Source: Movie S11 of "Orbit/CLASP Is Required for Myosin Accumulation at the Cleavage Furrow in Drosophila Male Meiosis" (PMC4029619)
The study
The authors film living Drosophila primary spermatocytes dividing in meiosis I to ask how contractile ring components and Orbit, the fly CLASP (a microtubule plus-end tracking protein), become positioned, and which cytokinesis genes this depends on.

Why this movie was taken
It belongs to an RNAi series in which cytokinesis-related genes are knocked down in spermatocytes and Orbit is followed. Here the cells express dsRNA against pebble, which encodes a RhoGEF that activates Rho1. The one marker is GFP-Orbit, shown in grey, so brightness reports where Orbit is. Wide-field fluorescence of testis cells spread under mineral oil; the methods give one image every 30 s, but playback speed is unknown and no clock or scale bar is visible in the frames provided. There are no labelled panels. Field and magnification appear to differ between the first and last frames, so the file may join more than one clip; this is unsure.

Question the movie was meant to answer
Where is Orbit during meiosis I in a Pebble-depleted spermatocyte, and does its distribution at the cleavage furrow region depend on Pebble?

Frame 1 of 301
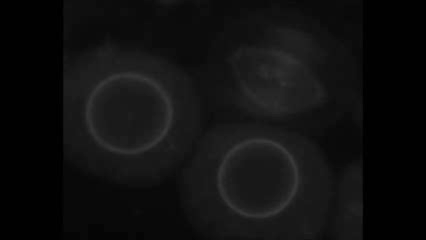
Primary spermatocytes of the fly testis are large cells that enter meiosis I with a big spherical nucleus. Their two centrosomes then build a spindle inside layers of nuclear-envelope and ER membrane that largely persist through division. At anaphase, peripheral and interior microtubules bundle at the equator. There Pebble, the RhoGEF, normally activates Rho1, which drives actin assembly and myosin II activity in the contractile ring. Orbit, the fly CLASP, binds microtubule plus ends and stabilises them, and in other work it reaches kinetochores and the central spindle. With pebble knocked down, the question is whether Orbit still gathers at the equator when Rho1 signalling is weakened, or whether it depends on that signalling.

For now no cell is furrowing. Two spermatocytes are still before spindle assembly: GFP-Orbit outlines their round nuclei as smooth, closed rims, with weaker signal in the cytoplasm. The third is further on, since Orbit marks a lens-shaped body tapering to two poles, with a few spots inside. This is probably a prometaphase or metaphase spindle, its outline formed by enclosing membranes or peripheral microtubules and the spots perhaps kinetochores. Nothing here yet tests Pebble, because its main known role starts at anaphase.

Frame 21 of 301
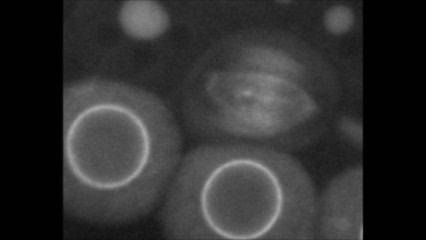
The dividing spermatocyte still appears to be before anaphase: its spindle keeps two tapered poles and an unsplit middle, and the cell shows no furrow. Orbit now marks streaks running along the spindle interior as well as its outline, with a compact bright spot near the middle. The streaks are probably microtubule bundles, including kinetochore fibres, and the spot a kinetochore cluster, where CLASP in other cells supports tubulin addition at attached plus ends. A crescent of Orbit lies alongside the spindle, perhaps on microtubules or membranes just outside it.

None of this shows that Orbit was newly recruited, because every cell brightens together partway through, which points to a change in exposure or display. The two neighbours still have smooth, closed nuclear rims, so they have not begun spindle assembly. A spindle can evidently form and persist after this knockdown, but the Pebble-dependent step has not yet been reached.

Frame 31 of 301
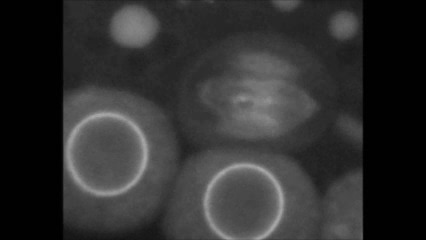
The dividing spermatocyte still holds a bipolar spindle and has not furrowed, but the spindle's interior appears to be getting more ordered. Orbit's streaks now run straighter and more parallel between the poles, and the spindle looks slightly longer, though a small tilt or focus change could account for that. Near the middle, Orbit marks two spots roughly in line with the spindle axis, the second clearer than before. They may be kinetochores of paired homologues pulled toward opposite poles, with Orbit at the attached plus ends, but without a chromosome marker this is a guess, and the spots have not separated enough to call anaphase.

The crescent of Orbit alongside the spindle persists, so it is probably a stable set of microtubules or membranes. The neighbours' nuclear rims stay closed. The change comes in one step because images are held over several frames, so no rate can be read. Orbit shows no equatorial band yet, and Pebble's role remains untested.

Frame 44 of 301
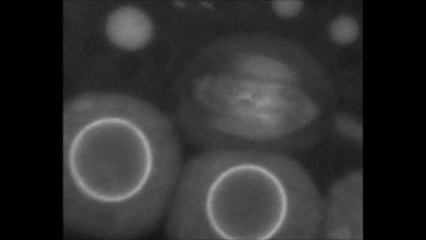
The dividing spermatocyte remains before anaphase, and its spindle is being remodelled internally. The two poles, the lens-shaped outline and the crescent beside it persist, but Orbit's interior streaks have lost their parallel layout: several now slant across the middle, and the central spots lie closer together and off the long axis. Spindle microtubules turn over within a minute or so in other cells, and bivalents in fly spermatocytes often reorient before settling, so attached bundles are probably shifting as chromosomes move. A slight roll of the spindle or a change of focal plane would look similar, since the neighbours also shift position slightly.

This weakens my earlier reading of steadily increasing order and of two spots being pulled apart, because the spots did not go on to separate toward the poles. The spindle is hardly longer, Orbit forms no equatorial band, and the cortex does not ingress. The neighbours' nuclear rims stay closed, so Pebble's step is still untested.

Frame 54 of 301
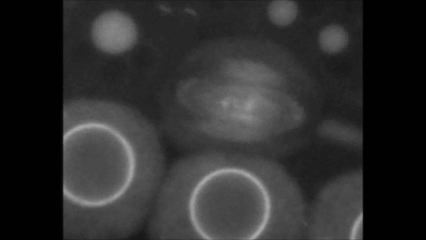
The dividing spermatocyte still holds a metaphase-like spindle, and its interior keeps shifting without committing to anaphase. Orbit's slanting streaks have given way to two compact spots on either side of the middle, lying more nearly along the spindle axis, with a short streak beside them. If these are kinetochores, the bivalents are probably still adjusting their attachments, but their small, reversible movements so far argue against homologue separation.

One pole now looks blunter, with a small granular Orbit signal at its tip. This may be a centrosome and its nearby microtubules, where CLASP is found in other cells, although a slight tilt or focus change could reveal it too.

Pole-to-pole length is nearly unchanged, and the crescent beside the spindle persists. The whole field drifted together, so the cells did not migrate, and another interphase-like nucleus with an Orbit rim came into view. With no equatorial band or furrow, Pebble's role remains untested.

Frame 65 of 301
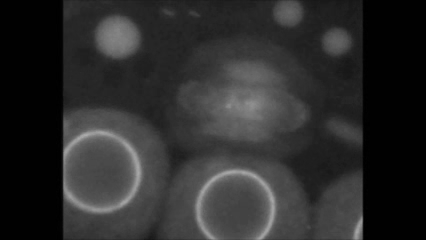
The dividing spermatocyte still looks pre-anaphase, but its spindle's outer boundary is loosening. Orbit no longer traces one smooth lens: the outline is fainter and uneven, and both ends now look like blunt, rounded lobes set off from a broader, hazy middle. The interior streaks have blurred into a diffuse central patch, with one small, distinct spot beside it. Peripheral microtubules may be rearranging, or the membranes around the spindle changing shape, as might happen when a spermatocyte nears anaphase. A roll of the spindle or a small focus change remains possible, even though the neighbours' nuclear rims stay crisp.

The central haze is not yet evidence of Orbit gathering at the equator. It forms no band across the spindle, the poles have barely moved apart, and the cortex has not ingressed. The spots have not separated poleward either. The neighbours' rims stay closed and merely drift with the field, so Pebble's role remains untested.

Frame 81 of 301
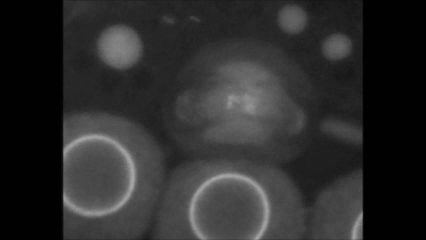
The dividing spermatocyte still looks pre-anaphase, with Orbit concentrating at the spindle's centre while the spindle stops short of elongating. The hazy central patch resolves into two bright, irregular clusters side by side along the axis. They grow clearer but not farther apart, so this looks more like gathering than separation. They are probably groups of kinetochores or nearby fibre ends on congressed bivalents, although a focus change could also sharpen them.

The rounded lobes at the poles stand out more from the middle, with the pole-to-pole distance nearly unchanged. They may be asters with their associated membranes.

Orbit now appears in two broad bands flanking the spindle, one on each side. The lone crescent described earlier is therefore better read as one side of a sheath of peripheral microtubules or membranes around the spindle. These bands run lengthwise and do not form an equatorial ring. With no furrow, Pebble's role remains untested, and the neighbours' closed nuclear rims show they have not entered division.

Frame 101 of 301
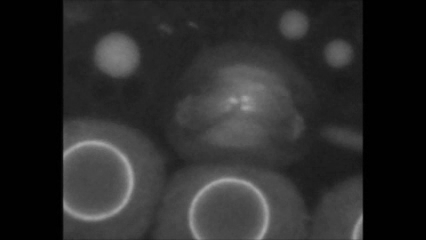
The dividing spermatocyte is still in a metaphase-like state, but Orbit at the spindle centre has sharpened from irregular clusters into compact spots: one toward one pole, and two side by side facing the other. This arrangement fits kinetochores of a few bivalents held across the spindle middle, with homologues facing opposite poles and Orbit at their attached microtubule ends. Without a chromosome marker that remains a guess, and focus could contribute to the sharpening. The spots clear in two steps, yet the gap between the opposing groups does not widen, so homologues have not visibly begun to separate.

The spindle has not elongated either. Its polar lobes keep their spacing, and the lengthwise Orbit bands still flank it, with faint streaks now visible in one, probably bundled peripheral microtubules. Orbit forms no equatorial band and the cortex does not ingress, so Pebble's role is still untested. The neighbours keep closed nuclear rims.

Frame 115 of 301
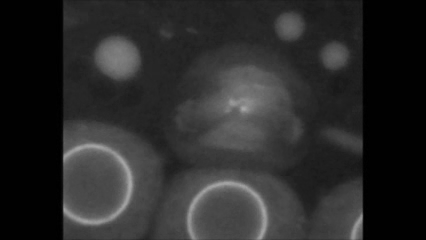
The dividing spermatocyte remains in its metaphase-like state, and the Orbit-marked sites at the spindle centre have rearranged without separating. The pair of spots facing one pole no longer resolves cleanly: one has faded, while the other stays bright and seems joined to the opposing spot by a short, crooked bridge of signal. If these are kinetochores, the bivalents are probably still rocking or turning on their microtubule bundles, held by balanced pulls from both poles. A slight focus shift could equally hide one spot, since the change comes in a single step as the whole field drifts.

This weakens the neat picture of homologues lined up facing opposite poles, and it argues against the start of anaphase, when the opposing groups should move apart. The polar lobes keep their spacing and the lengthwise Orbit bands persist, so the spindle's overall framework is stable while its centre shifts. With no equatorial Orbit band or furrow, Pebble's role is still untested.

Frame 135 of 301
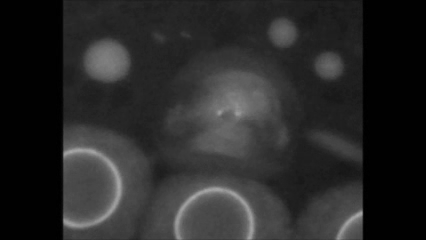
The spindle still appears to be holding at metaphase, with Orbit's central sites now resolved as two spots facing opposite poles. The crooked bridge between them has faded, and a small dark patch that excludes Orbit has emerged between them. This patch is probably a condensed bivalent with homologous kinetochores on opposite sides, which modestly supports the kinetochore reading that the last note weakened. Without a DNA marker, though, a turn of the bivalent or a focus change could produce the same view.

The spots are hardly farther apart than the outermost pair before, and the polar lobes have not moved apart, so this looks like a bivalent under opposing pulls rather than anaphase. The lengthwise Orbit bands persist, but one has become more wedge-shaped, suggesting that the peripheral microtubules or membranes are still shifting.

The cortex has not ingressed and Orbit forms no equatorial band, so Pebble's role remains untested. The neighbours' nuclear rims stay closed.

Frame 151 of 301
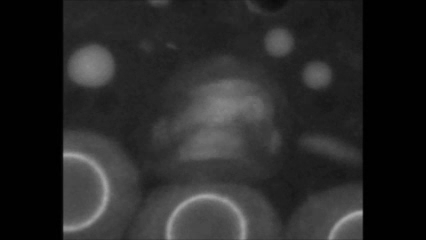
The spindle has probably started anaphase. Orbit's two central spots first give way to several weaker ones lying close together, and then no distinct spot remains, along with the small dark patch between them. Orbit could be leaving kinetochores, or the bivalent could have turned or slipped out of the focal plane. No spots moved toward the poles, so homologue separation was not seen.

In the same step that the last spots disappear, the polar lobes move about 5% farther apart, reversing a slight shortening through the metaphase-like period. The change is small, so spindle tilt could still explain it, but elongation together with loss of the spots fits anaphase onset.

Orbit now lies mainly in the two lengthwise bands, which carry smoother streaks along the spindle. These are probably bundled peripheral microtubules or the membranes beside them, and one band ends in a rounded, loop-like enlargement near a pole. At the cortex facing the spindle's middle, the cell outline rises into a low peak with a very faint thickening of Orbit.

Orbit forms no band across the equator and the cortex does not ingress, leaving Pebble's role untested. The neighbours keep closed nuclear rims.

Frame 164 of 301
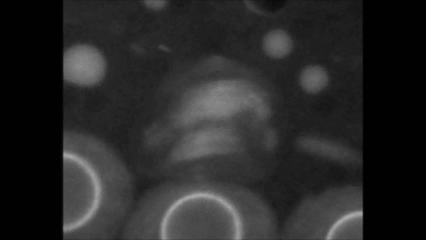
The dividing spermatocyte is continuing into early anaphase, since its polar lobes move a few per cent farther apart while Orbit's lengthwise bands are reorganised. The larger band has smoothed into a broad arc, and its loop-like end has flattened into a tapering tail toward one pole, so that loop was probably a passing fold of membrane or bundle. The other band has become more curved and narrows toward the opposite pole, with a clearer Orbit-poor gap between the two. Peripheral microtubules are probably bundling along the spindle's membrane sheath, although a roll of the spindle could also change how the bands appear.

No central spots have returned, so Orbit may have left kinetochores or they may still be out of focus. This second small gain in pole separation makes elongation more credible than one step alone.

The cortex facing the spindle's middle stays drawn out into a low peak, and its faint Orbit thickening is slightly stronger. Peripheral microtubules may be starting to contact it, but it is not yet a distinct spot. Orbit has not gathered across the equator and the cortex has not ingressed, so Pebble's role remains untested. The neighbours' nuclear rims stay closed.

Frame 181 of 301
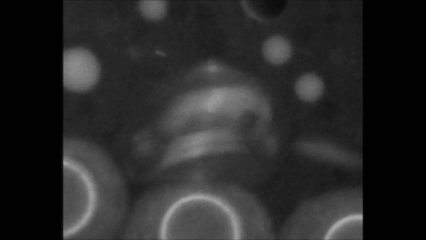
The spermatocyte is in anaphase, and Orbit is beginning to collect at its equator. The faint thickening at or just beneath the cortex facing the spindle's middle condenses into a small Orbit spot that brightens progressively. Directly inward, the larger lengthwise band then gains a brighter patch at its midpoint, perhaps where microtubule plus ends overlap and bundle. A weak signal lies near the opposite cortex, but it was already faintly present, so a complete equatorial ring is not established.

The polar lobes move about another 10% apart, beyond the field's drift, so spindle elongation is now clear. An Orbit-poor pocket near one pole has become rounder and may hold chromosomes, though this is unmarked.

This is the first evidence bearing on Pebble: early Orbit gathering may not need full Pebble activity, although residual protein is possible. The cortex beside the spot has not ingressed. It is drawn outward into a peak with the spot just inside, so furrowing remains untested.

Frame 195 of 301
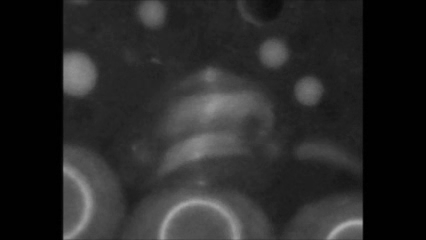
The anaphase spermatocyte now has Orbit concentrated at opposite sides of its equator. The weak haze beside the far cortex has condensed into a small, distinct spot, while the first cortical spot has become larger and rounder. Each lies roughly outside a bright patch on the adjacent lengthwise band, the newer patch being a small focus on the outer edge of the smaller band. This could be an equatorial Orbit ring seen in optical section, fed by plus ends of peripheral microtubules, though two spots do not prove a continuous ring.

This strengthens the hint that Orbit can reach the furrow region with Pebble reduced, although residual Pebble remains possible. The cortical spots moved with the field rather than toward each other, and the near cortex still peaks outward, so ingression is not evident.

A point of Orbit also sharpens at one polar lobe, probably a centrosome. Because it appears in the same step as the new cortical spot, a focus change may contribute to both. The lobes separate only slightly further, so elongation is slowing.

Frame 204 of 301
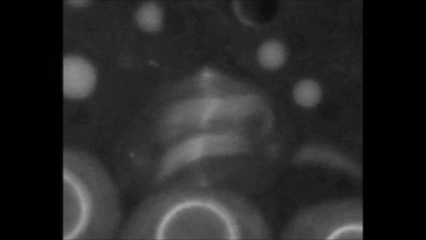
The anaphase spermatocyte is building an equatorial zone of Orbit inside the spindle. In the larger lengthwise band, the midpoint patch narrows into a slanting bar that reaches inward, while in the smaller band the edge focus spreads into a bar across its full width. The two bars line up roughly with the cortical spots. This is probably where overlapping plus ends are bundling into the central spindle, with Orbit stabilising them.

At the near cortex, the Orbit spot becomes the apex of a tent of faint streaks, probably peripheral microtubules converging on the equator. The far cortical spot softens but is still present, so two opposed cortical sites persist, as expected if an equatorial ring is seen in section. A continuous ring is still not shown.

Midzone gathering is therefore tolerated by this knockdown, although residual Pebble remains possible. The cortex has not ingressed, and the cortical spots have not drawn closer. One polar point sharpens further, consistent with a centrosome, but any added pole separation is slight.

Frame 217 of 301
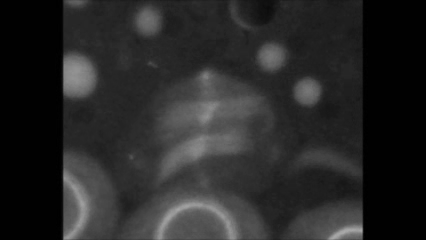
The anaphase spermatocyte is concentrating Orbit at its midzone while the spindle's lengthwise bands lose signal. In the larger band, the slanting bar thickens into a compact wedge, broad on the side facing the near cortex and tapering inward, and it stands out more from the dimming band around it. In anaphase, antiparallel plus ends are probably bundling more tightly there and holding Orbit as microtubules elsewhere turn over, although bleaching or focus could account for some of the dimming. In the smaller band, the bar stays in place but does not strengthen, so this compaction is uneven.

The near cortical Orbit spot becomes a cleaner point, with a faint stem running inward toward the wedge, perhaps peripheral microtubules linking cortex and midzone. The tent of streaks softens into a rounder fan. The far cortical spot remains only haze, so a full ring is still unproven.

The near spot has not moved inward beyond the field's drift. Midzone Orbit is therefore maintained despite the knockdown, residual Pebble aside, without visible furrowing yet.

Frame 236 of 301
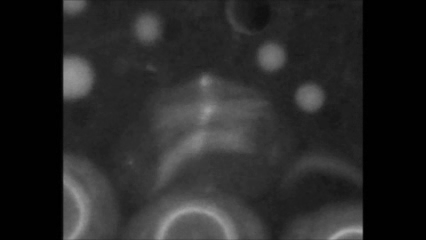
The anaphase spermatocyte keeps Orbit concentrated at its equator and is probably drawing its midzone bundles closer together. In the larger band, the wedge first narrows to a slanting bar, then becomes a compact focus with short streaks trailing inward, as expected if overlapping plus ends are bundling tightly. The smaller band bends more sharply, with its apex toward this focus, and the gap between the two midzones shrinks. Peripheral bundles may be bowing inward at the equator, although spindle tilt could give the same view.

The near cortical Orbit spot also lies closer to the larger band's focus. However, it moved about as far as the drifting field while the focus stayed nearly still, and it remains at the apex of a tent rather than in an indentation. Furrowing is therefore still not shown. The smaller band's bar is less distinct, and the far cortical haze is weaker, so a complete ring remains unproven. Orbit thus persists on the near side despite the knockdown, residual Pebble aside.

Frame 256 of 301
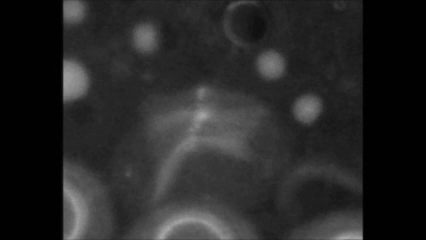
The anaphase spermatocyte is joining its midzone bundles into a nearly continuous line of Orbit across the equator. A short beaded chain now bridges the gap between the bright focus in the larger band and the apex of the smaller one, and the near cortical spot stretches inward toward the same line. The beads are probably overlapping plus ends on interior bundles, as expected in a maturing central spindle. Neighbouring rims soften slightly, so focus may have helped reveal them.

Relative to the drifting field, the focus and the smaller band's apex shift toward the near cortex, and that band thins and bends into a sharp arch. Far-side furrowing does not visibly cause this. Between the arch and the neighbouring cell lies Orbit-labelled cytoplasm as bright as that nearer the poles, with no dark cleft, and the cell's far boundary still rests against its neighbour. The bundles are therefore more likely moving through the cytoplasm as they gather together. The near cortical spot dims and mostly follows the drift. Its tent flattens without indenting, and the last haze at the far cortex is lost.

Midzone Orbit is thus assembled and maintained despite the knockdown, residual Pebble aside, while cortical Orbit weakens and no furrow forms in this view.

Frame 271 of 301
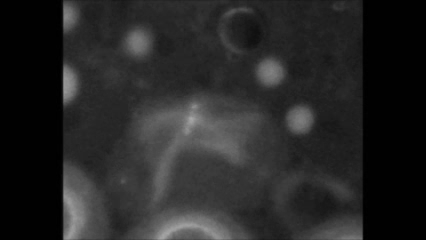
The spermatocyte is compacting its equatorial Orbit into a short, dense row without a visible furrow. The near cortical spot, the bright focus and the beads draw together progressively until the row is roughly a third shorter. The spot moves inward beyond the field's drift for the first time, while the smaller band's apex shifts toward it from the far side. Since the spot moves somewhat deeper inside the cell's edge, it is partly detaching from the cortex rather than riding in on a furrow. Antiparallel bundles probably slide and zip together, perhaps once their hold on the cortex weakens, although spindle tilt could also shorten the row.

The smaller band becomes asymmetric: one arm straightens and runs almost directly into the row, while the other dims near the apex and ends in a broad, blunt patch.

The near cortex flattens from its former peak but does not dip below its shoulders, and Orbit-labelled cytoplasm still fills the space between the arms. Loss of the peak could be a relaxing pull from microtubules or very weak ingression. In other work, pebble-mutant spermatocytes fail to form F-actin rings or furrows [PMC8870657], which fits this cell. Orbit remains concentrated at the midzone despite the knockdown.

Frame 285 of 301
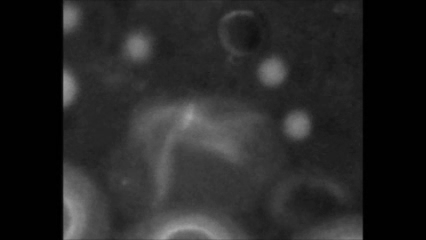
The spermatocyte's equatorial Orbit has collapsed from a beaded row into a single short focus, so central-spindle bundles are gathering into a tight midzone although the cell is not pinching. The change appears in one step, and the beads also lose definition, so a focus shift may contribute to their merging.

The compaction is lopsided. The end of the row farthest from the near cortex moves toward it, against the field's drift, while the near end does not move further inward. The two arms of the smaller band now bend into the focus from opposite spindle halves, and the blunt end of one arm smooths into a taper, probably as peripheral bundles are drawn into the midzone.

A one-sided furrow would put a dark gap between those arms. Instead the space holds Orbit-labelled cytoplasm at least as bright as that near the poles and continuous with it, and the far boundary still lies against the neighbour. The near cortex is almost flat, without a notch. Microtubule bundling therefore explains the convergence better than constriction, although a shallow furrow outside the focal plane cannot be excluded. Orbit stays concentrated at the midzone through this knockdown.

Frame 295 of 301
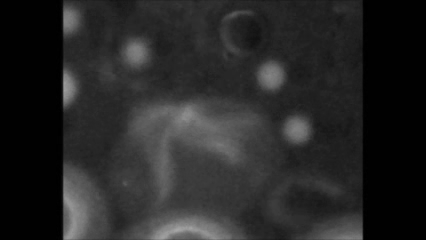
The spermatocyte still holds Orbit in one equatorial focus, but that focus is weaker and less tightly defined. The short, upright streak becomes a dimmer, rounder patch, and the straighter arm of the smaller band loses most of its bright link to it, so the arm now fades out just short of the midzone. Some antiparallel bundles may be losing overlap or Orbit as the central spindle matures. The same view would arise if the midzone slipped partly out of focus, which is plausible because the change comes in one step.

The focus hardly moves while some neighbouring structures shift, and the other arm and the broad Orbit haze in both spindle halves persist. The cell keeps a single rounded outline: the near cortex is flat across the equator, and cytoplasm fills the space between the arms. It is still undivided in this view, with no furrow seen forming or regressing, which fits weak Rho1 activation after Pebble loss. Equatorial Orbit persists in reduced form despite the knockdown.

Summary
A fly primary spermatocyte uses kinetochore fibres to align bivalents. It then bundles peripheral and interior microtubules at the equator, where Pebble normally activates Rho1 to build the contractile ring. With pebble dsRNA expressed, one cell aligned, elongated its spindle and built an Orbit-rich midzone, but it did not visibly furrow. The file holds 31 distinct images, each held about ten frames. It is not known whether they are consecutive, so I give frame numbers.

Orbit outlined a bipolar spindle at frame 1 and labelled shifting streaks and spots, probably kinetochores, through about frame 135. These spots were gone by 151, as the spindle poles began to separate. They moved apart by almost 30% between about 141 and 211 and then held, which marks anaphase. A faint Orbit thickening at the equatorial cortex from 151 became a clear spot by 181, when a patch formed at a band's midpoint. A second spot was distinct at the opposite cortex from 191 and faded away by about 251. Orbit concentrated at the midzone of both bands by 204–217, bridged them by 256, and compacted into one focus by 285, which had weakened by 295. The midzone gathered toward one side of the cell. Cytoplasmic Orbit traces the cell's edge: the near cortex peaked outward and later flattened, and neither side showed a cleft. The neighbours kept closed nuclear rims.

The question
The movie answers this partly. Before anaphase, Orbit marks the spindle outline, interior fibres and probable kinetochores (frames 1–135). Later it gathers at two opposed cortical sites and on the central spindle (181–217), and remains at the midzone as a weaker focus at 295. Equatorial recruitment of Orbit therefore occurs in this pebble RNAi cell, while cortical Orbit is lost or detaches as the midzone compacts.

No furrow is visible to the end. In other work, pebble-mutant spermatocytes make no F-actin ring or furrow [PMC8870657], so the lack of one fits an effective knockdown, but the measure is indirect. The movie does not show that recruitment is fully Pebble-independent or normal in amount: it has one cell, no control and no measure of residual Pebble. Two spots in section do not prove a complete ring, and a shallow furrow outside the focal plane cannot be excluded.

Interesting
1. The midzone converges on one side without visible pinching. From 236 to 295 the smaller band bends into two arms meeting near one cortex, yet cytoplasm as bright as that near the poles fills the space between them. In the series' anillin-depleted cell, by contrast, the outline shows a deep notch. Bundles may zip together by themselves and slide sideways when no ring holds them centrally. I am confident of the bending and fairly confident that no open cleft formed. Film Orbit with membrane and myosin II markers in z-stacks, comparing controls and measured knockdowns.

2. Equatorial Orbit appears near the cortex before it concentrates inside. The cortical signal (faint at 151, clear by 181) precedes the midpoint patch (181) and weakens from about 250 while the midzone persists. Peripheral plus ends may deliver Orbit first, with retention at the cortex perhaps needing Rho1 or the ring. Confidence is moderate for the order and low for the cause, given the single focal plane. Track plus ends with EB1, photobleach both pools, and inhibit Rho1.

3. Central spots vanish as the spindle starts to elongate, before equatorial gathering. Orbit might move from kinetochores to the midzone at anaphase onset. The timing is now supported by pole separation, but confidence in a transfer is low, since focus or bivalent rotation could explain the loss. Add kinetochore and histone markers, and photoconvert kinetochore Orbit to follow it.

